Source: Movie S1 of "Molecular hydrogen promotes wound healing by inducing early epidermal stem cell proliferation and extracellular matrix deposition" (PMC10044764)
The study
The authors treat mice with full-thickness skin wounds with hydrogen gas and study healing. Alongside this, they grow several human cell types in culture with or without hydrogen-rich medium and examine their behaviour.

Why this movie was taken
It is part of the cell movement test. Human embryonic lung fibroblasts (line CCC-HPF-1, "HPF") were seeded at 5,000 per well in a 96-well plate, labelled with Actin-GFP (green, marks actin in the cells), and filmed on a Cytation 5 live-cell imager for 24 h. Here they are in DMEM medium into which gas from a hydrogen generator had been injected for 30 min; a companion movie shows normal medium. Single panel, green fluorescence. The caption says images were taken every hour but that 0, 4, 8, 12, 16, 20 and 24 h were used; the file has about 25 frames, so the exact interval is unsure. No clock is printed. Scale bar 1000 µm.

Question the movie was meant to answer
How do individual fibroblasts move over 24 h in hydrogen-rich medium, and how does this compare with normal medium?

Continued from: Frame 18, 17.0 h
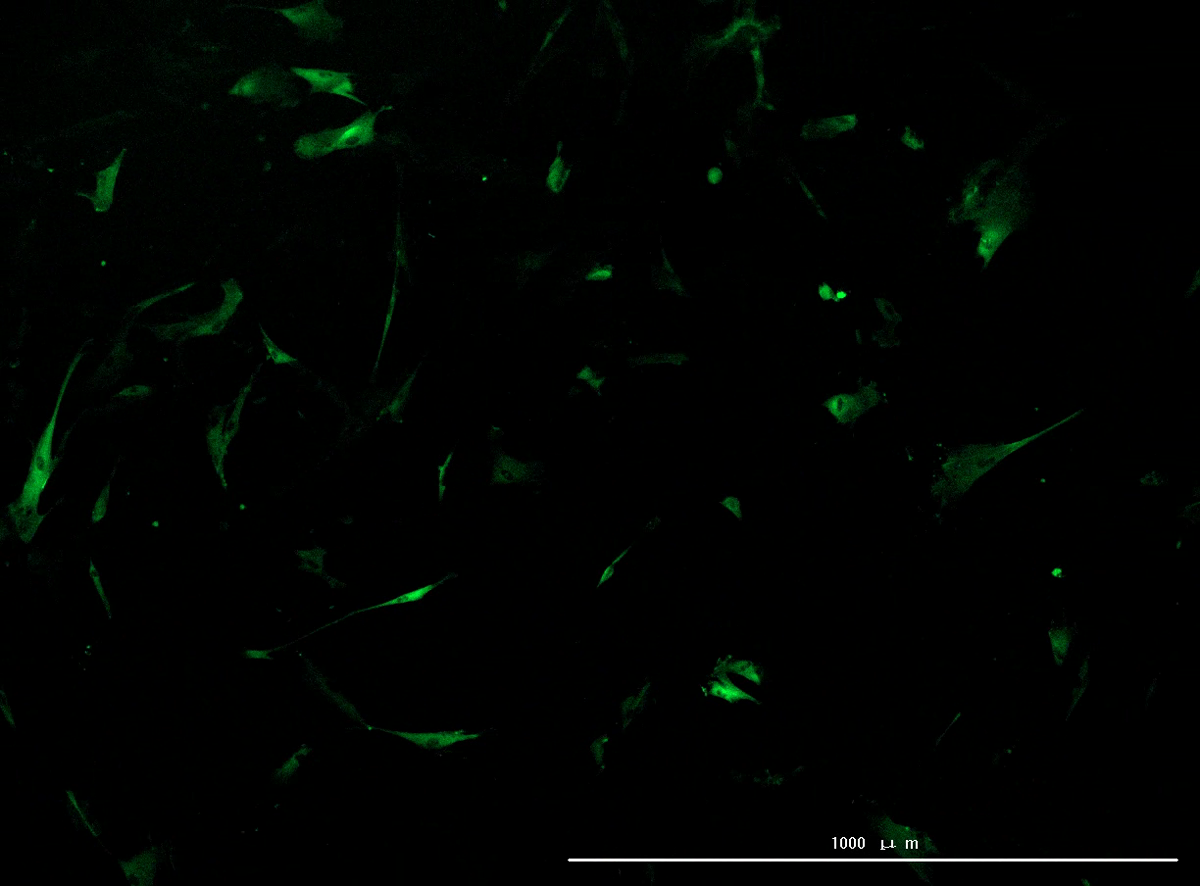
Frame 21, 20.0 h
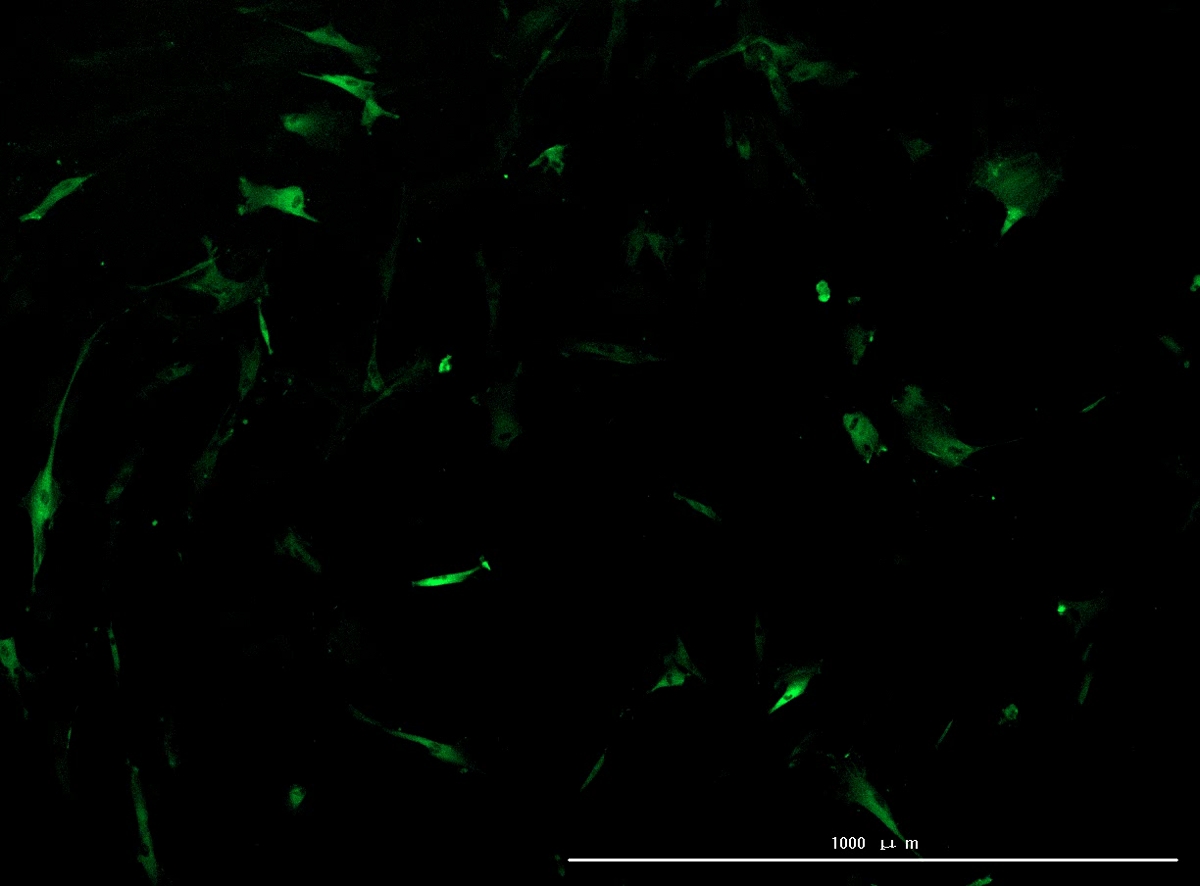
Stored rear tension is now being released in several fibroblasts. The horizontal spindle keeps its long tail through 18 h and then draws it in; between 19 and 20 h the rear shoots forward, shrinking the cell from about 365 µm at 17 h to 130 µm as its actin gathers into a short, bright body. The large right-hand spindle also pulls in its tail by 20 h, and the short thin piece near the tail's old tip is probably a torn retraction fibre. The left-edge spindle shows the opposite state: its rear holds, its front narrows to a point and its nucleus advances only about 20 µm/h. The fan-shaped cell at upper right avoids both extremes, its short bright rear keeping pace with its lamella at a similar speed.

The bright upper-left cell contracts about 130 µm toward its broad end, becomes a blebbed compact body at 18 h, then re-spreads across its old axis at 19 h and swings partly back by 20 h, without a visible daughter.

The ragged pair at lower centre separates to nearly 200 µm, consistent with contact inhibition, although chance repolarisation could do this. The right-centre cell's earlier fast, straight run has slowed. The upper central cell, a ball since 14 h, re-spreads, so it was not dying. Directions remain mixed.

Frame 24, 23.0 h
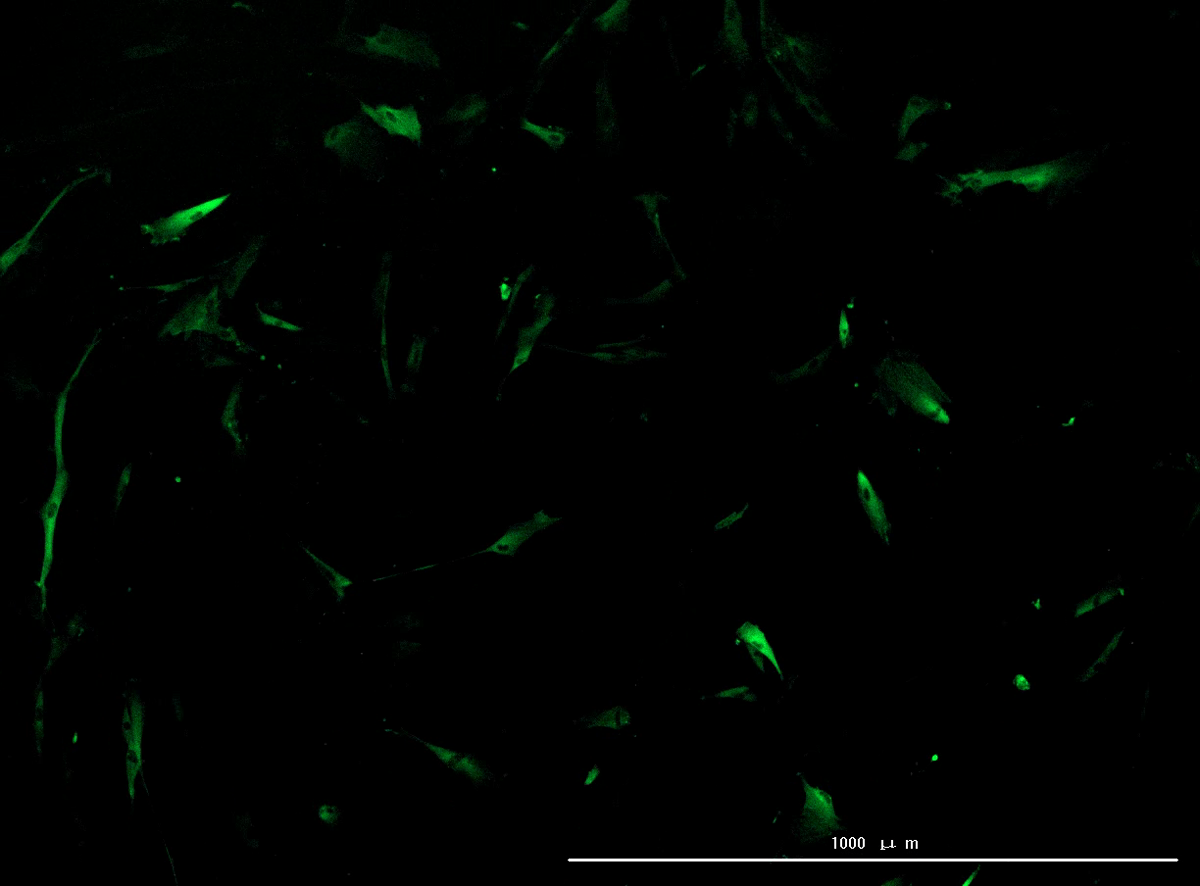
The fibroblasts are restarting the crawling cycle after releasing their rears. The horizontal spindle, recoiled at 20 h, elongates by 22 h, then its body advances; overall it gains roughly 130 µm, again trailing a thin strand of about 200 µm. That strand points toward a neighbour and may include a link to it. The bright upper-left cell contracts, throws out several lobes by 22 h, and becomes a tapered spindle behind a ragged front, having moved about 150 µm.

Release is uneven. The spindle at lower right-centre snaps into a compact, bright body by 21 h and re-spreads, consistent with stored tension recoiling. The left-edge spindle stays held at both ends, its nucleus advancing only about 25 µm.

The bright, two-lobed compact cell right of centre becomes a small spindle, arguing against death. The fan-shaped cell at upper right ends its long run: it draws its bright rear into the body by 22 h and stretches across its former path, staying in place, so it has probably lost its old polarity before choosing a new front. Its ragged end may include a neighbour. Directions remain mixed; any hydrogen effect still needs the companion movie.

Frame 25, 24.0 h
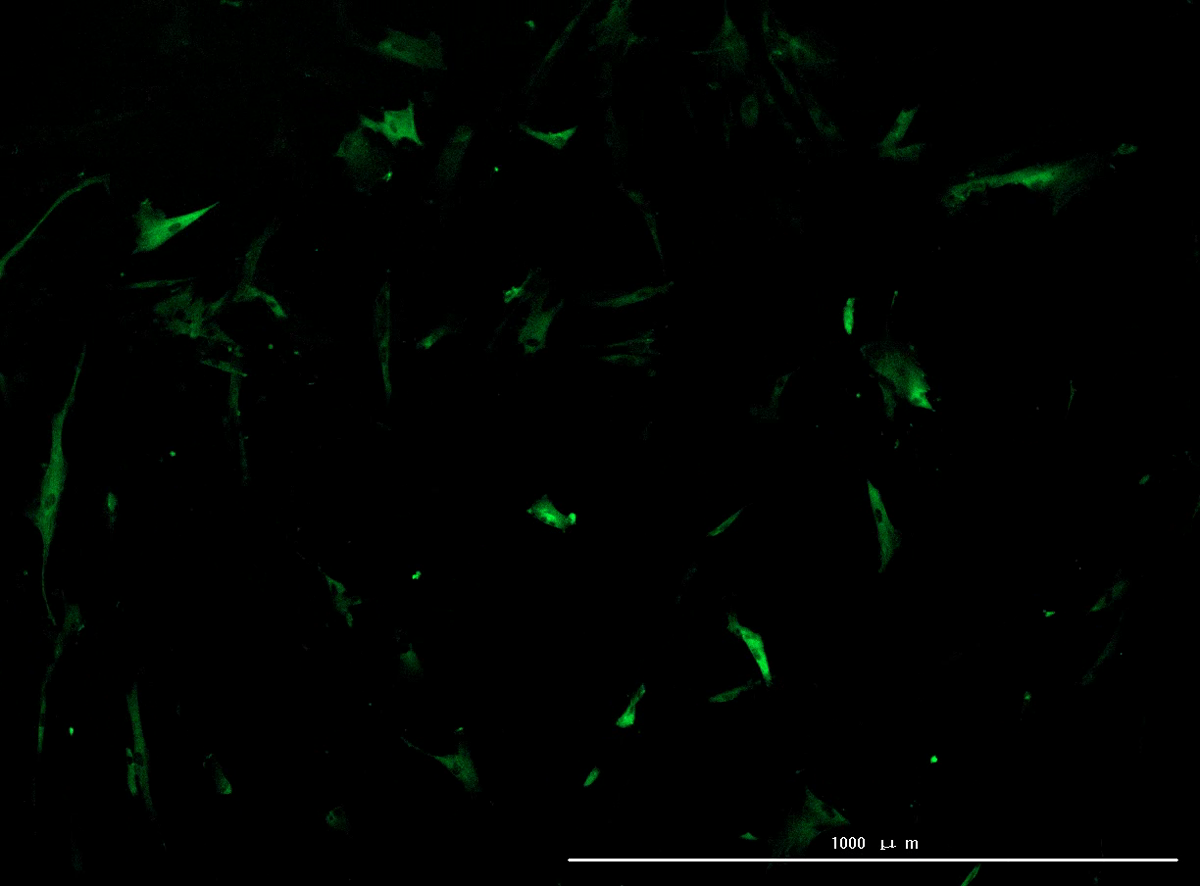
The fibroblasts end the 24 h still crawling, with neighbours at opposite stages of the cycle. The horizontal spindle releases its rear again: its long strand disappears and the cell shortens from about 310 µm, strand included, to 80 µm, becoming a bright, ragged body with a knob at its front. The body gains far more ground than the leading tip, so most of this is rear recoil, probably actomyosin contraction pulling the last adhesions free. A bright fragment on the strand's old path may be torn-off cell material.

The bright upper-left cell is instead protruding. Its ragged front fans into a wide lamella while its nucleus advances about 40 µm and its tail tapers to a point, confirming the front-rear polarity that emerged at 23 h. The left-edge spindle withdraws its upper tip by about 35 µm and broadens around its nucleus, so its long hold is loosening.

Directions remain mixed, and motility shows no clear decline, although this movie alone cannot attribute that to hydrogen.

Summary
Human lung fibroblasts crawl by extending actin-rich fronts, gripping the substrate, pulling the body forward and releasing the rear. Adhesion and actomyosin, which Actin-GFP does not show directly, probably set the pace. At 0 h the cells were already spread and polarised, and in the first hour they mainly reshaped their ends. By 3-5 h several translocated, drawing out tails. Rear release was clear at 6-8 h, and the lower-right spindle's long tail held until about 11 h. From 9 to 14 h overlapped cells separated, and some cells rounded and re-spread. The large cell at right, anchored at first, polarised by 11 h and crawled fan-first for about 250 µm between 8 and 20 h, near 20 µm/h, before stretching across its path. A smaller cell ran straight at about 65 µm/h from 14 to 17 h. The spindle that re-spread at 14 h stretched, recoiled between 19 and 20 h, stretched again by 23 h and recoiled at 24 h. Others, such as the left-edge spindle, stayed held for hours. Contacts either broke or persisted, directions stayed mixed, and no division was proven. Crawling continued to the end.

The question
The movie answers the question partly. In hydrogen-rich medium, individual fibroblasts move intermittently and without a shared direction: bursts of roughly 50-100 µm/h, more when a cell contracts, alternate with pauses, reshaping and sudden rear recoil. The 3-6, 14-17 and 19-24 h frames show this best. Motility does not fade: brighter cell bodies shift by a median of about 25-28 µm per hourly frame early, midway and late.

In the companion movie of normal medium, the same estimate gives 23-30 µm per frame, and cell outlines change by a similar fraction each hour over the first 8 h. These two films therefore show no clear gain in speed with hydrogen. This does not exclude one: each is a single field, faint cells escape measurement, some matches between frames are uncertain, and the control loses most visible cells after about 5-8 h. All speeds assume hourly frames, recoil or drift can inflate them, and dissolved hydrogen was not measured here. A firm answer needs matched tracking of speed, persistence and net displacement in replicate wells.

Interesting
1. Some fibroblasts contract, then re-spread across their old axis (12-14, 16-17 and 18-19 h). Contraction may erase polarity and allow a turn. I am fairly sure of the shape sequence, unsure of the cause. Test: film every few minutes with Golgi and adhesion markers, with and without a ROCK or myosin II inhibitor.

2. Crawling cells leave beaded strands and fragments (6-8, 20 and 24 h). These could be torn retraction fibres or migrasomes, vesicles that grow on retraction fibres and detach when the fibres break (PMC5674152). Confidence is moderate for shed material and low for migrasomes; fading background may also make debris easier to see. Test: membrane dye, TSPAN4 labelling and higher magnification.

3. Rounding repeatedly ended in re-spreading, without a clear daughter pair. One left-side cell rounded at both 6 and 11 h, and another stayed a ball from 14 to 19 h, which suits adhesion turnover better than mitosis. Confidence is moderate, since hourly frames could miss division. Test: a nuclear or cell-cycle reporter, plus a death dye, at 5-10 min intervals.

